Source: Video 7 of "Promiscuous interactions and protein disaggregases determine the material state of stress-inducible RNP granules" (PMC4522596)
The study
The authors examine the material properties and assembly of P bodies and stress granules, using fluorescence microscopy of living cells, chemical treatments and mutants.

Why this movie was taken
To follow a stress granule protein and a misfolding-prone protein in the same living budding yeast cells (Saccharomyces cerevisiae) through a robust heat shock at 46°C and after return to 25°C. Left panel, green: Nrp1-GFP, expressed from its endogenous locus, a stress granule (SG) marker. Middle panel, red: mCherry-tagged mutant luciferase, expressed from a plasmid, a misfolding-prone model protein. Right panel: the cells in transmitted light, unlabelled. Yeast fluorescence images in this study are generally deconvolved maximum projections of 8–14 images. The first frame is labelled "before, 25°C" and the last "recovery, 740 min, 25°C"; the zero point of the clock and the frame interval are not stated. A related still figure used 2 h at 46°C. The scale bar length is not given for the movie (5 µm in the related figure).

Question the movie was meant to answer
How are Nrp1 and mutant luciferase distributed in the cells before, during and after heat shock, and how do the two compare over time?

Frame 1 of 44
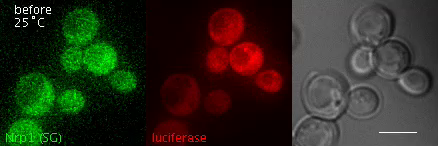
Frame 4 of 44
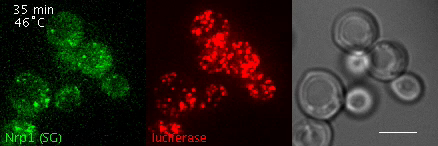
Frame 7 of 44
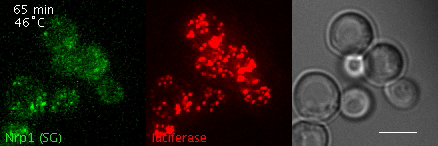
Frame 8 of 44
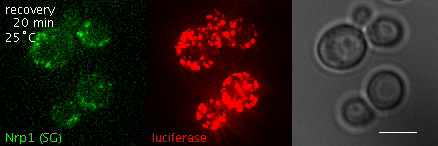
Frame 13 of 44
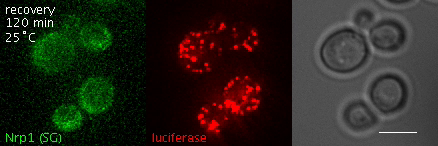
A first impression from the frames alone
Luciferase aggregates precede distinct Nrp1 granules, which then appear on only a subset of them. At 15 min every cell has many luciferase foci while Nrp1 is mostly diffuse. At 25-65 min distinct Nrp1 granules lie on luciferase foci, yet many luciferase foci show no Nrp1, including bright ones. The order fits seeding or trapping by misfolded protein; the incomplete overlap means a further feature, such as bound mRNA, local chaperones or aggregate age, may decide which aggregates receive Nrp1. Order and overlap are seen; causation is inference. Nrp1 is also the weaker signal, so its onset could be detected late.

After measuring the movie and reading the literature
Luciferase clumps first; stress-granule protein joins, unevenly
In all 7 heated yeast cells of one movie, a misfolded test protein had already clumped by 15 minutes, while the stress-granule protein Nrp1 gathered on those clumps mostly by the next image, in amounts that differ between cells and clumps; other movies show the delay varies and the test protein is not needed.

What cannot be tested comes first: there is no heat image before 15 min, no tag swap, and no label for RNA, chaperones or other misfolded proteins. The movie can show order and overlap, not cause.

The order holds in Video 7. In 7 of 7 cells luciferase foci exist at 15 min and Nrp1 at such foci rises by 25 min; it remains higher at 65 min in 6 of 7, the exception being a cell cut by the frame. Over the field, luciferase contrast is near plateau at 15 min (0.72 against 0.82 later), while Nrp1 goes from 0.14 to 0.39 to 0.58. Weak signal is not enough to explain this: luciferase given Nrp1's brightness and noise would show about 40 foci at 15 min, and Nrp1 shows 13, with 10 before heat. Nrp1 is nonetheless slightly enriched already at 15 min.

The order does not generalise cleanly. In Video 8 Nrp1 lies on Ubc9ts foci by 15 min, and noise-matched counts are 36 against 30. In Video 9 Pbp1 stays weak throughout, so it fits in direction only. Fig 5A shows shared foci after 10 min.

The 'subset' claim is weaker. In Video 7, 34 of 73 luciferase foci are clearly Nrp1-positive, and 15 of 36 brighter ones are not, but 'negative' foci carry some Nrp1 and values are graded. Much of the difference is between cells: 13 of 16 foci positive in the large lower cell, 21 of 57 elsewhere. After removing cell, luciferase level and local Nrp1, a focus's Nrp1 rank agrees at 0.35-0.39 between adjacent frames and only 0.13 over 30 min. This came out against a lasting property that selects particular aggregates.

Luciferase is not needed: in Video 11 wild-type cells without it go from 2 Nrp1 foci at 9 min to 18 at 14 min and 32 at 19 min. This meets the timing part of the reader's own refutation test; positions cannot be compared.

The best reading is a difference in aggregation threshold. The paper shows luciferase or Ubc9ts aggregating alone at 42 C, calls stress-granule components less aggregation-prone, and shows by particle assay that misfolded protein can nucleate stress granules in robust heat but is not required. That a shared pool of heat-damaged protein lies underneath is my inference. What is left as new is small: the order between 15 and 25 min in one field, and a per-focus count. The stills already show unshared luciferase foci.

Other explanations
1. Luciferase aggregates are the necessary seed or trap (about 7%). For: order and position; particles show sufficiency. Against: Nrp1 granules without luciferase on a similar timescale; authors say interaction with misfolded protein is not required.
2. The lag is mainly weaker Nrp1 signal (about 13%). For: Nrp1 noisier (about 20 vs 9 grey levels), already slightly enriched at 15 min, and lag small in Video 8. Against: noise-matched luciferase shows about 40 foci, Nrp1 13.
3. A licensing feature (mRNA, chaperone, age) divides aggregates into competent and not (about 5%). For: 15 of 36 brighter foci below cutoff. Against: graded values, Nrp1 present in 'negatives', persistence only 0.13 over 30 min after corrections. No RNA or chaperone label: untested.
4. Chance overlap in projection (under 5% as main effect). Against: overlap correlation 0.43-0.62 vanishes on shifting one channel.
5. Cell-to-cell variation in luciferase or Nrp1, focus depth or stress severity produces most of the apparent subset (likely, about 60%; compatible with the best explanation). For: 13 of 16 versus 21 of 57 foci positive. Which of these differs is untested.

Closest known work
PMC4522596 (source; opened): nearest. Same strain, proteins and stress; reports co-deposition, lower aggregation propensity of Nrp1 and nucleation by misfolded protein. Left as new: only the 15-to-25 min order in one 46 C field and the count 34 of 73.
PMC8153170 (passages opened): 42 and 46 C yeast heat SGs carry Hsp104 and Hsp42, taken to suggest misfolded protein; no luciferase or order in the passages seen.
PMC3581570 (passages opened): eEF3 foci at 42 C precede eIF3 SGs at 46 C; different proteins, and a temperature comparison.
PMC10342647 (passages opened): kinetics of misfolding-reporter foci in two yeasts; no Nrp1 comparison in the passages seen.
PMC5470046 (abstract only): misfolded SOD1 variants accumulate in human SGs; different cells.
Cherkasov et al. 2013 (not found in PMC, NOT opened; as cited): SG formation coincides with aggregation, SGs proposed to assemble around misfolded proteins. It may already give the order.

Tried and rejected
Lasting focus-by-focus selectivity: first favoured on rank agreement of about 0.6, then withdrawn when correction for cell, luciferase and local Nrp1 left 0.13 over 30 min. Clear repeat of the order in Video 9: withdrawn, since Pbp1 stays weak throughout. Whole-cell Pearson correlation: rejected, 0.56 before any foci. Raw Nrp1 peak counts above 30: rejected, 37 before heat. Channel misregistration: rejected. Two discrete aggregate classes: not established. Searches 22-24, 26, 27 and 37 found no direct match, among open papers only.

